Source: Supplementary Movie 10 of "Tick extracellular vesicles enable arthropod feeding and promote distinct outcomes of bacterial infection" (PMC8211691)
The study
The authors collect extracellular vesicles (tiny membrane-bound particles released by cells) from tick cell lines and tick salivary glands, measure them, and test how they relate to tick feeding, host skin immunity and bacterial infection.

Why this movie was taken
It is the uninfected sample in a set of three nanoparticle tracking recordings; the other two are from cells exposed to Anaplasma phagocytophilum (intracellular) or Borrelia burgdorferi (extracellular). Vesicles came from the Ixodes scapularis cell line ISE6, kept in vesicle-depleted medium, and were purified by stepwise centrifugation, a 0.22 µm filter and ultracentrifugation, then resuspended in PBS. No cells are in view: this is a particle suspension in a NanoSight instrument. In this method particles appear as bright spots of scattered laser light on a dark background; spot size on screen is not the true particle size, which software works out from each particle's motion. There is no colour marker. Single panel, 640 by 480 pixels, 240 frames; frame interval and scale are not given.

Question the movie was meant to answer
How many particles, and of what sizes, are in the vesicle preparation from uninfected ISE6 cells, for comparison with cells exposed to bacteria?

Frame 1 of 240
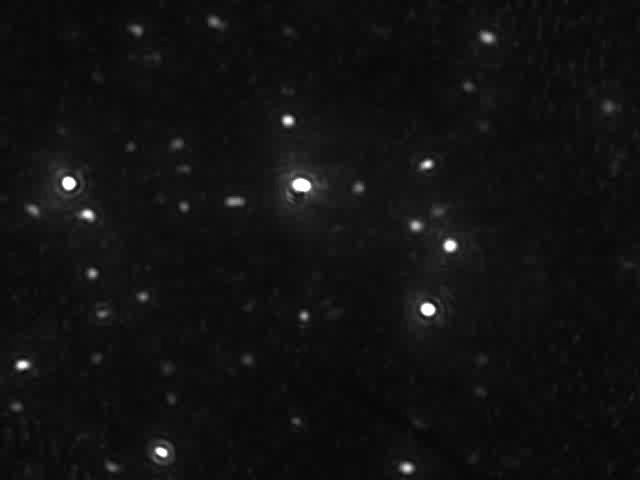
Tick cells release membrane-bound vesicles, and here those shed by uninfected ISE6 cells float free in PBS, away from the cells that made them. In other animal cells, such vesicles arise when multivesicular bodies fuse with the plasma membrane (exosomes) or when the plasma membrane itself buds outward. Their protein, lipid and RNA cargo can alter recipient cells; in tick saliva, the recipients would include host skin and immune cells. Once suspended, vesicles do not propel themselves: water molecules jostle them, and smaller ones diffuse faster, so tracking each path gives a hydrodynamic diameter. This sample sets the uninfected baseline against which vesicle output after bacterial exposure can be judged.

The preparation is a dilute, mostly dispersed population, with a few dozen separate scatterers and no large clumps. Particles probably vary in size, since a few scatter intensely while many are faint, and scattering climbs steeply with diameter; depth in the laser sheet also affects brightness, and the rings mark bright or defocused particles. The strongest scatterers may be larger vesicles or small aggregates formed during ultracentrifugation. Scattering alone cannot separate vesicles from co-purified protein particles, and a single frame cannot yet show diffusion.

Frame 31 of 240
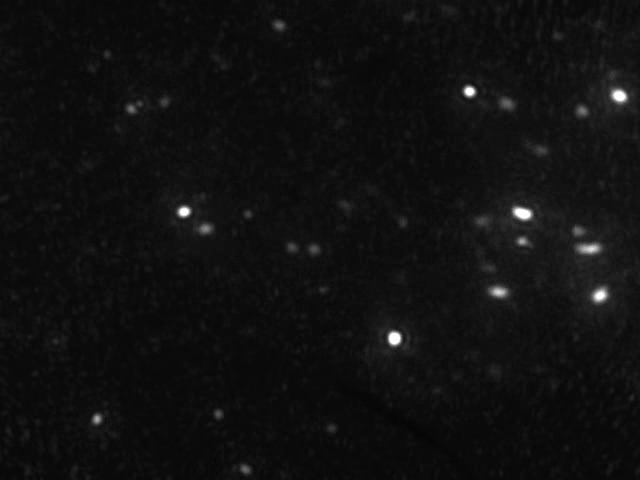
The vesicle suspension is being carried along by fluid flow, while thermal jostling adds a smaller random path to each particle. Nearly all the trackable scatterers travel the same way, toward one side of the field and slightly across it, with similar step sizes throughout. This shared motion must be bulk drift, from pumping or convection, and says nothing about vesicle size. Size information lies in the departures from it: neighbours change spacing as they travel, as expected from diffusion, though flow differences with depth could contribute.

The drift also replaces the particles being sampled. One scatterer that starts faint becomes very strong near the downstream side and leaves, and the upstream side is now sparser, so no single frame gives a reliable concentration.

One particle that began bright and ringed fades almost to background while still drifting, whereas another brightens. Probably both are shifting in depth through the laser sheet, which weakens my earlier use of brightness as a guide to size.

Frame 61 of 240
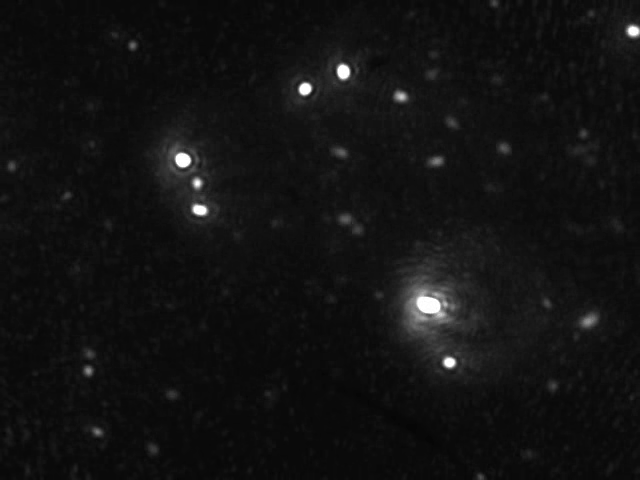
The preparation holds at least one exceptionally strong scatterer, so my opening remark that it has no large clumps needs softening. As the suspension drifts on, what is probably the faint member of a close pair brightens sharply, then becomes the most intense object in view with a broad halo. Its rise fits entry into the laser sheet, but reaching that intensity suggests a large vesicle, an aggregate formed during pelleting, or a contaminant; a 0.22 µm filter cannot remove clumps formed afterwards.

Its companion stays alongside for a while, then is no longer resolved. Overlap in projection or a change of depth explains this more simply than vesicle fusion. Three other bright particles travel together but shift relative to each other, so they are probably separate rather than bound.

The earlier group has left downstream and new particles have replaced it. Meanwhile, the halo can hide small vesicles nearby, biasing the count against the faintest ones.

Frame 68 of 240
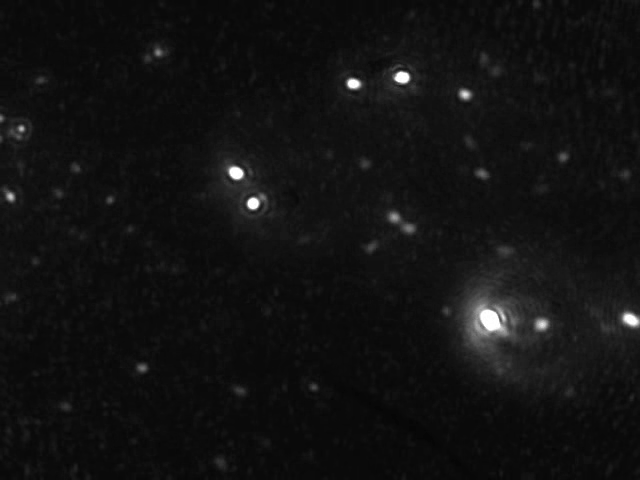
The suspension keeps drifting the same way, and diffusion is visibly rearranging the particles within it. The upper bright pair changes both spacing and orientation as it travels, so these two are probably unbound. Two ringed, probably defocused particles on the upstream side advance about two-thirds as fast as most others, but they are followed for only a few frames, and random steps of the size seen here could produce such a lag. It therefore does not show that fluid moves more slowly at their depth.

In the group of three, the small middle particle closes on a bright neighbour until they are no longer resolved. Overlap or loss into the glare is likelier than aggregation or fusion, but the frames cannot settle it. Two faint particles downstream stay close and move almost equally, so they may be a loosely joined doublet or just chance neighbours.

Beside the strongest scatterer, one particle fades from view while another steadily brightens. Both probably cross the laser sheet, so some vesicles will give tracks too short for reliable sizing.

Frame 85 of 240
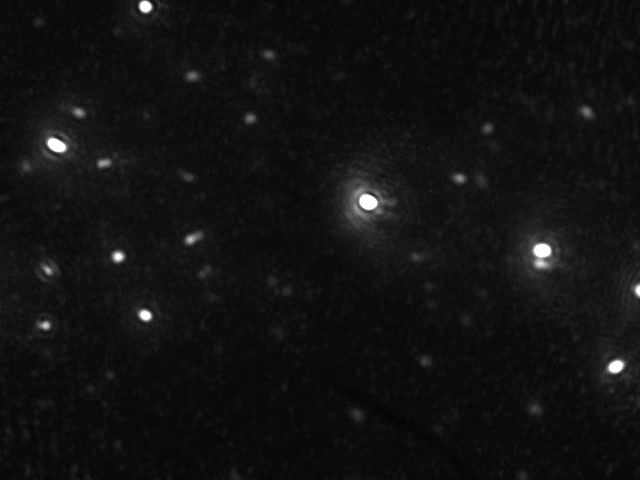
The vesicle suspension keeps drifting, and one close pair stays together without showing that it is bound. The faint downstream pair brightens and keeps a similar spacing, while the line joining its members swings from oblique to level to nearly upright. A tumbling doublet would also turn, but two vesicles small enough to pass a 0.22 µm filter would probably sit too close to be seen apart once they touched. Two separate particles diffusing side by side, probably at different depths, therefore fit better than vesicles stuck together during pelleting.

The pair left from the group of three converges until its smaller member disappears in the glare. The remaining scatterer then dims sharply and rebounds with a strong halo, while the former strongest one loses most of its own. Because they change out of step, the laser is an unlikely cause; depth shifts or tumbling irregular aggregates could explain it. This weakens my earlier inference from peak intensity to a large object.

The upper bright pair fades out before reaching the edge, probably leaving the laser sheet, as new particles arrive upstream.

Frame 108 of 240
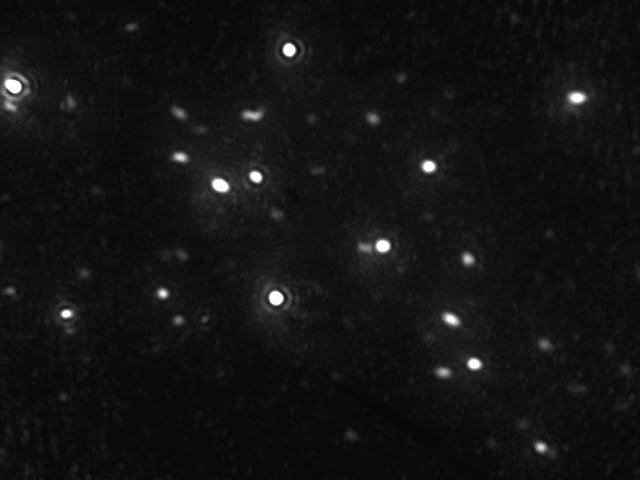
The close downstream pair separates, as expected of two free particles. Its smaller member drifts out to roughly double the spacing, dims and is lost from view, so its earlier swing in orientation came from independent diffusion rather than from tumbling vesicles stuck together.

The suspension keeps drifting, and brightness tracks particle identity poorly. The strongest mid-field scatterer loses its halo, shrinks and fades from view well before the edge, probably leaving the laser sheet. Upstream, a faint particle passes close to two others and becomes one of the brightest in view. Entry into the sheet explains this more simply than aggregation, because a separate companion remains beside it. Higher up, two bright neighbours look like a split pair, but the trailing one is probably a faint follower that brightened while the leader dimmed.

Such crossings can swap identities or truncate tracks, distorting size estimates. Newly arriving scatterers keep replenishing the sample.

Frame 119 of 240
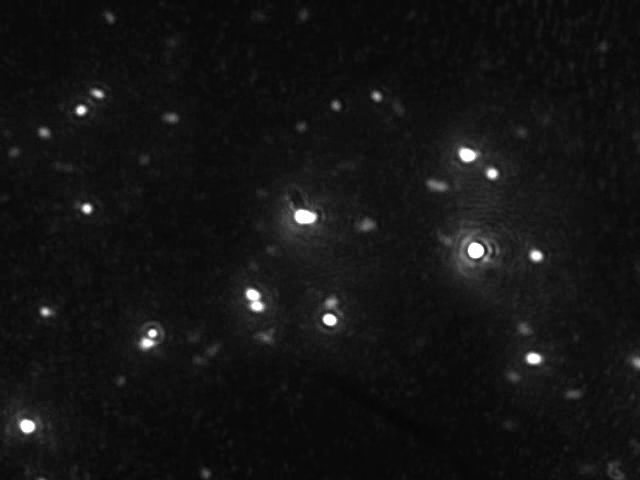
Overlap, rather than fusion, now explains at least one close encounter directly. As the suspension drifts on, a ringed upstream particle and its fainter companion blend into one elongated spot, then separate again within a few frames. Two other pairs close in, one nearly touching, but by the same logic they may lie at different depths. The faint companion of the mid-field scatterer falls further behind as that scatterer gains a strong halo, so those two are probably unbound.

Brightness also reverses quickly. The lower strong scatterer dims sharply and rebounds, while two neighbours trade brightness before the leading one drops from view. Since other particles do not change in step, laser flicker is unlikely. One-way entry into the sheet, my earlier explanation for brightening, is too simple for these cases; small depth excursions, interference between overlapping scatterers, or rotation of irregular particles fit better. Tracking could therefore break one particle into several short tracks, or briefly count two as one.

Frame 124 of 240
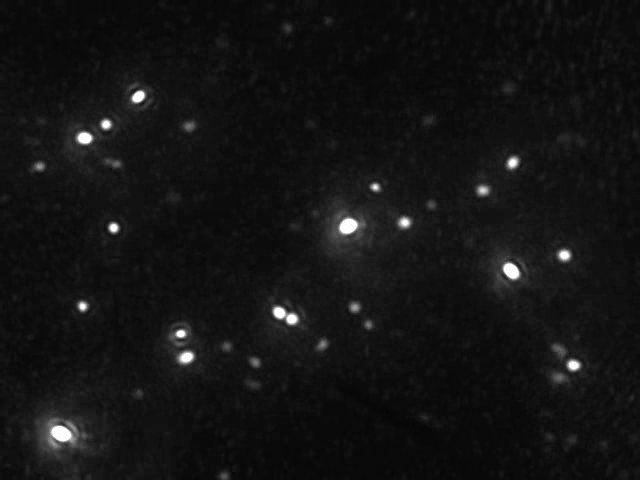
Thermal jostling is separating some neighbouring vesicles faster than drift alone would. The ringed upstream particle and its companion are now about twice as far apart, which supports the earlier overlap reading. Higher up, another pair also nearly doubles its spacing. Neighbours differ across the flow as well as along it, which fits diffusion better than simple shear, though depth-dependent flow may still contribute.

The nearly touching pair near mid-field briefly blends and re-resolves, its axis swinging from near upright to shallow while its spacing barely changes. It could be a tumbling doublet, but the earlier pair that later parted argues for caution.

Below the mid-field scatterer, one particle dims sharply, rebounds and dims again while others hold steady. Repeated depth crossings, rotation of an irregular particle or interference with its faint neighbour could do this. An upstream particle meanwhile brightens strongly, so visible counts reflect detectability as well as vesicle number.

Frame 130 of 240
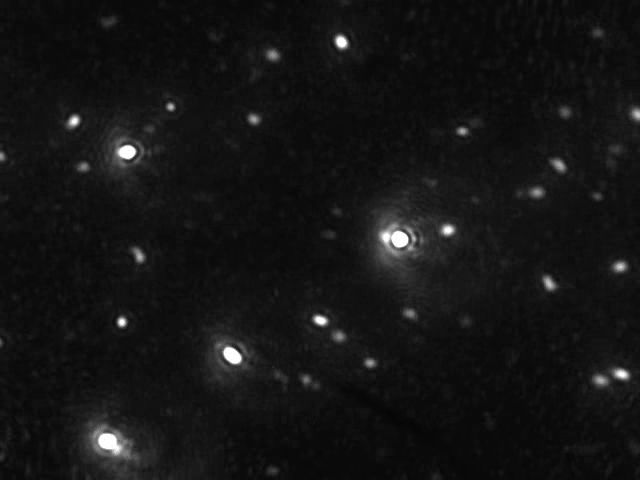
The tumbling-doublet reading of the mid-field pair now looks wrong. After a few frames almost in contact, its members part to well beyond their earlier spacing and one dims, as expected of separate vesicles diffusing within the continuing drift.

The ringed upstream particle and its companion do the reverse: having moved apart, they steadily converge into one elongated, intense spot that remains unresolved. Their earlier overlap and separation makes another overlap likeliest, though adhesion cannot be excluded until they part. Meanwhile, tracking could count two particles as one.

The visible sample is also turning over in depth. The strong downstream scatterer loses its halo and much of its intensity, and two of the upper trio fade as the third brightens. Near the top, a particle brightens from faint to strong well inside the field. These opposite changes probably reflect separate depth shifts in the laser sheet, rather than changes in the vesicles themselves.

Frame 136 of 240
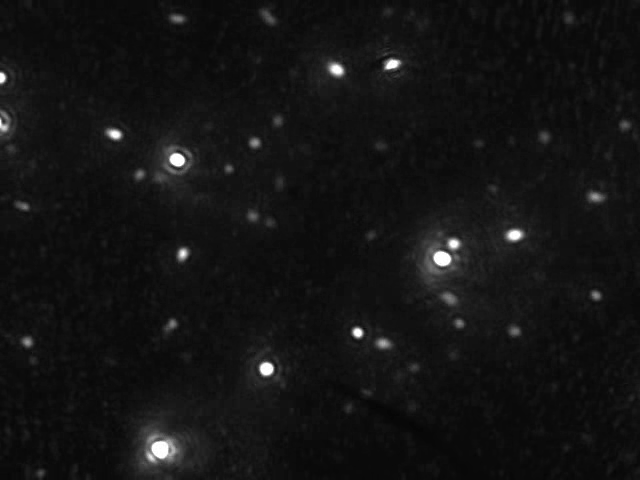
The drift now carries one vesicle-sized particle past another, which attachment would not allow at this distance. The strongest mid-field scatterer begins with a companion on its upstream side; the two blend, then the companion reappears alongside and ends ahead of it, only slightly farther away. Meanwhile the companion advances roughly half as far again as the scatterer, about as far as the bright neighbour downstream, which pulls away. A faster layer of fluid could carry both, but so short a lead can also come from diffusion alone. A tumbling doublet is unlikely, because filtered vesicles in contact would probably be too close to resolve.

Nearer the lower edge, another strong particle changes from elongated to round, and a faint satellite shows beside it for a few frames before fading from view. Elongated images therefore need not mean elongated vesicles; overlap or movement during exposure could produce them.

The downstream close pair leaves the field while strong scatterers enter upstream, so drift continues to renew the sample. Several intensities dip and rebound, giving no sign of lasting change in the particles.

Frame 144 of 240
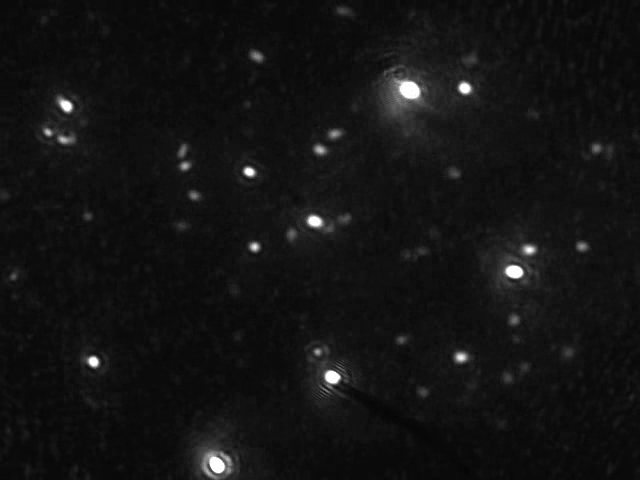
Random jostling explains even the largest separation here. Two neighbours below mid-field more than double their spacing, but about two-thirds of the widening comes in the first two frames. After that the laggard's steps are uneven, and the leader advances only about a quarter farther. A layer of slower fluid should hold a particle back steadily, whereas diffusion gives this kind of irregular gain.

The upper bright pair draws together, spreads past its starting spacing and returns, with almost equal net advance. The mid-field scatterer and the companion that had outpaced it now keep pace with each other, so that lead did not last and probably also came from diffusion. Their spacing still changes by about half, which disfavours a rigid doublet.

One intense entering spot separates into two weaker ones, another case of overlap hiding a particle. Meanwhile, an upstream scatterer collapses to faint, rebounds and dips again within a few frames, favouring interference or particle rotation over one-way depth drift.

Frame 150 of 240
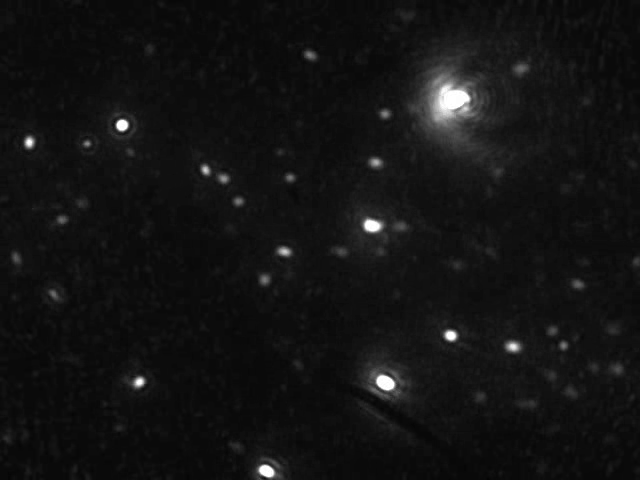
Diffusion is now clearly parting neighbouring vesicles. Two particles upstream of the strongest scatterer more than double their spacing, mostly across the flow, while advancing almost equally. Downstream shear alone cannot do that, and a bound doublet would not part. Farther upstream, another pair almost blends and re-resolves with its axis turned from upright to oblique, and ends clearly wider apart, so these two are probably free particles whose images overlapped. The trailing member advances less than the mid-field scatterer, but a few frames of random steps can account for that.

Intensity keeps changing independently. A bright downstream scatterer collapses within about one frame and stays faint, probably leaving the laser sheet, although rotation or interference could trigger so abrupt a loss. A ringed particle near mid-field drops from view, then rebounds, while a lower one brightens steadily. The strongest scatterer's halo fluctuates and ends broad; it is probably a large particle or aggregate, and its glare could hide fainter vesicles.

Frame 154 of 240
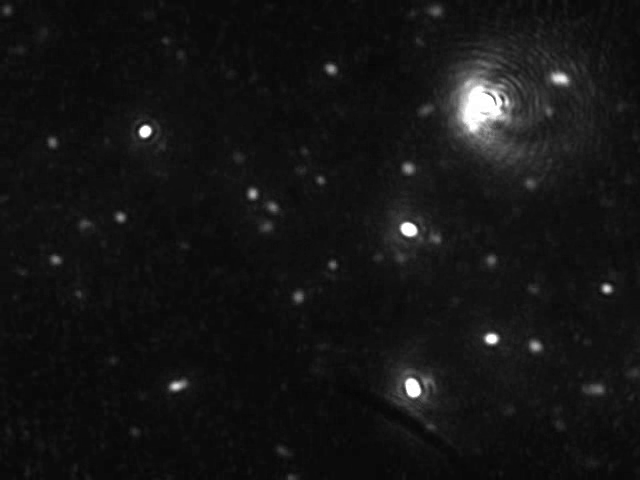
Diffusion continues to reshuffle the drifting vesicles, and changes in brightness show how identities can be exchanged. In the chain of three upstream of mid-field, the trailing member fades almost from view, leaving two bright members. A chain of three then reappears, but its third member is probably a different particle: a faint one alongside brightens as it draws close. The number has recovered while the particles counted have changed.

Below mid-field, the leader of two bright neighbours moves farther at first, then the follower gains on it and closes about a third of the gap. A changing speed ranking fits diffusion better than fixed depth-dependent flow. The mid-field scatterer's faint companion keeps roughly the same spacing, which chance pacing can explain; a gap this easy to resolve argues against contact.

The strongest scatterer's core alternates between compact and ragged, consistent with a rotating irregular aggregate, but saturation and interference could also do this. Neighbours remain visible within its outer halo, so its glare probably hides vesicles mainly near the core.

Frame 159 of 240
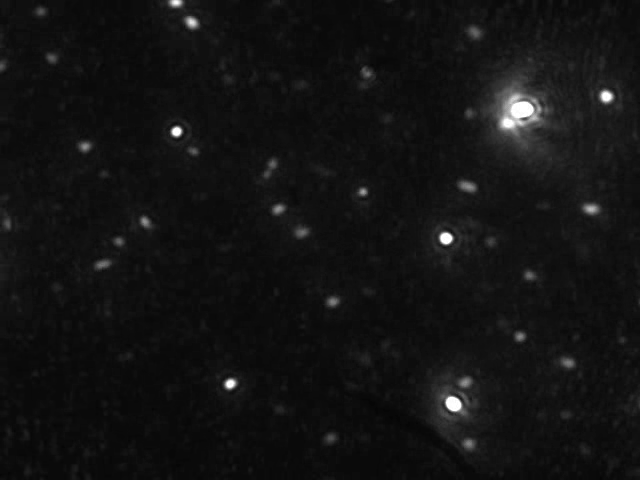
Diffusion within the drift now separates the mid-field scatterer from its faint companion: the companion pulls ahead almost steadily and the gap grows by more than half, as expected of unbound particles.

The strongest scatterer has a smaller neighbour at its edge. This neighbour persists as the halo contracts, its bearing swings and its spacing narrows slightly. Part of the ragged outline I linked to a rotating aggregate therefore probably came from this second particle, although the core still changes shape on its own. Whether the two are attached remains open.

Below mid-field, the follower that was catching its leader falls back, their gap widens mostly across the flow, and the follower dims over about two frames. Such a reversal fits random jostling. Beside the lower strong scatterer, one faint neighbour brightens and another emerges from the glare, while bright particles enter upstream. Particles therefore continue to become countable through shifts in depth or glare as well as by arrival.

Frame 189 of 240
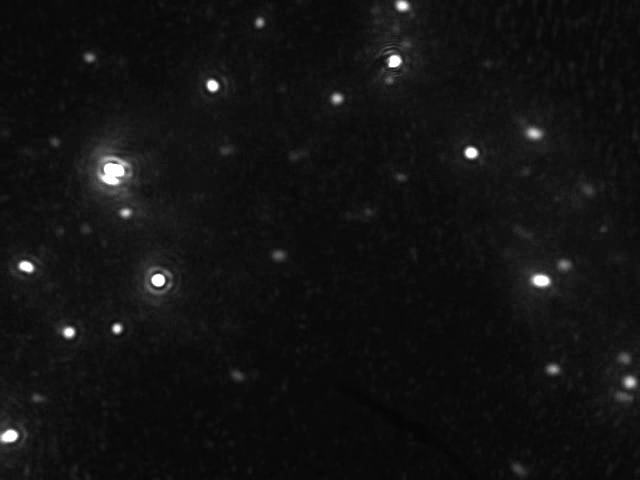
Large or efficient scatterers now look like a recurring minority of this preparation rather than one-off contaminants. As drift carries the earlier strongest object out of the field, two more haloed particles enter upstream, though brightness still cannot separate large vesicles from aggregates. The departing object's neighbour merges into its glare and is not clearly resolved again, so whether they were attached stays unsettled.

Both newcomers travel among smaller particles. The lower one arrives with two neighbours, blends with the nearer, then shows only one faint spot beside it and finally none. The upper one advances more slowly at the end; one neighbour blends into it while another appears to pass from behind to slightly ahead. Overlap and diffusion explain this more simply than adhesion or fusion.

The former mid-field scatterer dims almost to background well inside the field while a particle behind it brightens strongly, probably opposite depth shifts. Halo and depth together therefore determine which vesicles are counted.

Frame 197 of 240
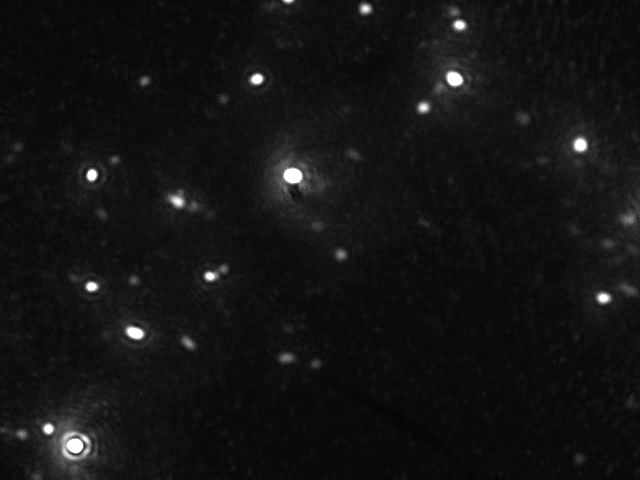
Intense scattering now looks like a passing state for at least some vesicle-sized particles. While the suspension keeps drifting, the upper haloed newcomer loses its rings within about two frames. The brightest spot there is then probably its neighbour, though the two may have exchanged places, and the cluster ends faint and irregular. The lower one loses its ring and dims more gradually, and a small companion emerges ahead of it. Conversely, a barely visible particle near mid-field becomes one of the strongest scatterers within a few frames. These particles are probably crossing the laser sheet, with overlap or interference contributing. My last note therefore inferred a recurring minority of large particles too readily.

Another intense object enters upstream with smaller neighbours, while a bright downstream particle collapses to faint in about one frame. Near the top, a follower closes roughly two-fifths of its gap to a brighter leader; diffusion or depth-dependent flow could explain this. Only sustained tracks can separate vesicle size from these optical changes.

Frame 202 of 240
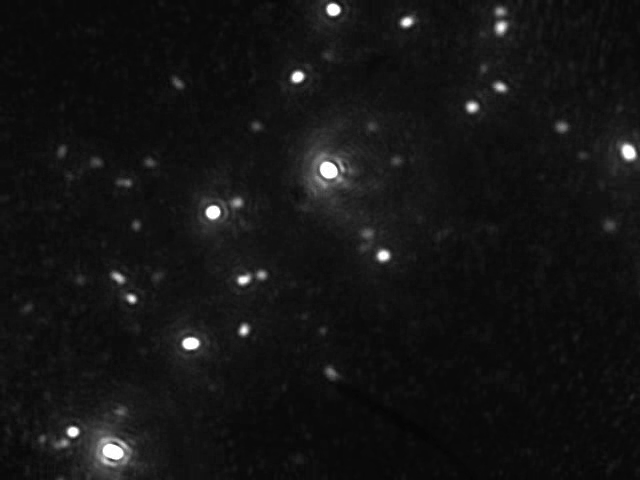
Thermal jostling keeps separating neighbouring vesicle-sized particles as the suspension drifts. The intense object near the lower corner holds its rings while its bright companion falls behind, widening their gap by about two-fifths, mostly late, so they are probably unbound. The small mid-field pair more than doubles its spacing from its closest point, then partly closes again, which a rigid doublet would not do.

Farther upstream, two neighbours shift relative to each other across the flow while advancing only slightly farther than the general drift. Jostling accounts for both, without needing faster fluid at their depth.

The irregular cluster that had lost its rings becomes a compact, ringed scatterer with one resolved companion, supporting a reversible optical change over breakup of an aggregate. Another ringed particle nearby dims within two frames and does not recover, probably leaving the laser sheet. The faint lower pair ends as one spot, so overlap or loss from the sheet has again lowered the visible count.

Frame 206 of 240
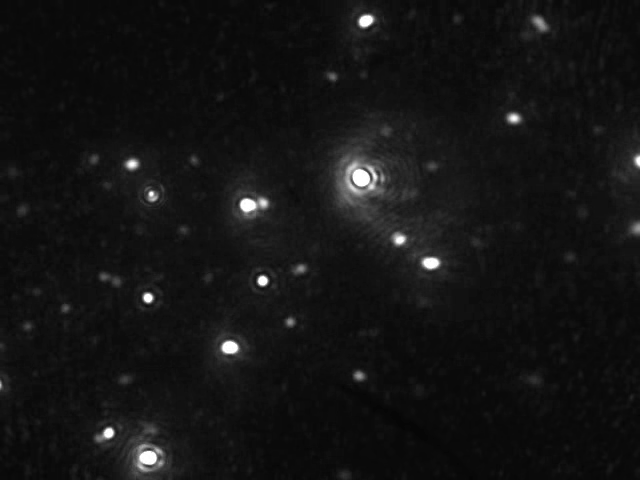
The compact ringed scatterer I treated as one particle probably contains at least two. As the suspension drifts, its core becomes lopsided, briefly shows distinct lobes, then closes into one spot again; overlapping particles or a rotating aggregate both fit, so my reversible optical change is not the whole explanation. Its separate companion loses about a third of its spacing, which by itself need not mean attachment.

Below it, the mid-field pair parts to about twice its spacing because the trailing member advances only half as far. Four frames are too few to tell slower fluid from a run of short random steps. The same particle dims for one frame and recovers its ring, so even a sustained path may be broken by tracking.

Upstream, one faint particle brightens within a frame, then becomes a ring around a weak core, while two scatterers nearer the top fade. These changes probably reflect separate depth shifts, so particles keep entering and leaving the countable set without necessarily leaving the sample.

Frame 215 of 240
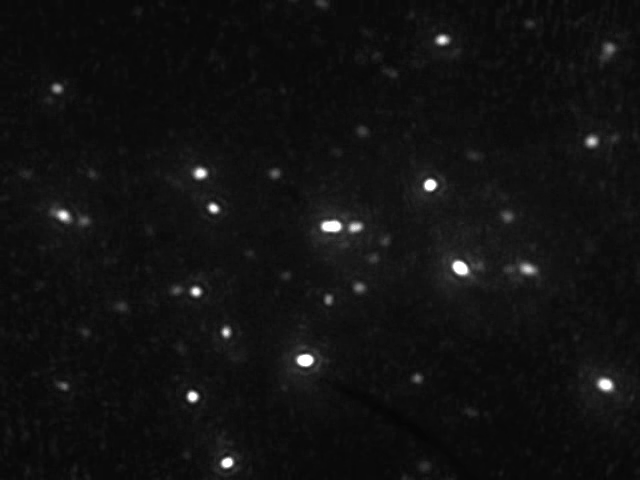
Separate particles now better explain the mid-field scatterer's lopsided core. As the suspension drifts, a lobe on its upstream side is briefly resolved as a small second spot, merges or disappears, and then the core elongates while its companion stays ahead. This favours overlap over a single rotating aggregate, but does not show whether the particles are attached.

Strong scattering proves transient again: the strongest object and the haloed one near the lower edge both lose their halos over several frames, while a faint downstream particle brightens steadily. Opposite changes fit individual movement through the laser sheet better than loss of laser power. Below the mid-field cluster, the ringed particle that had lagged regains the general pace, dims almost to nothing and probably returns as a faint spot. Its lag therefore fits random jostling better than a slow layer of fluid.

Downstream of the strongest object, a leading particle fades while a second one, faint and just ahead of it, brightens to take its place. A tracker linking the two as one would record too large a jump, exaggerating diffusion and underestimating size.

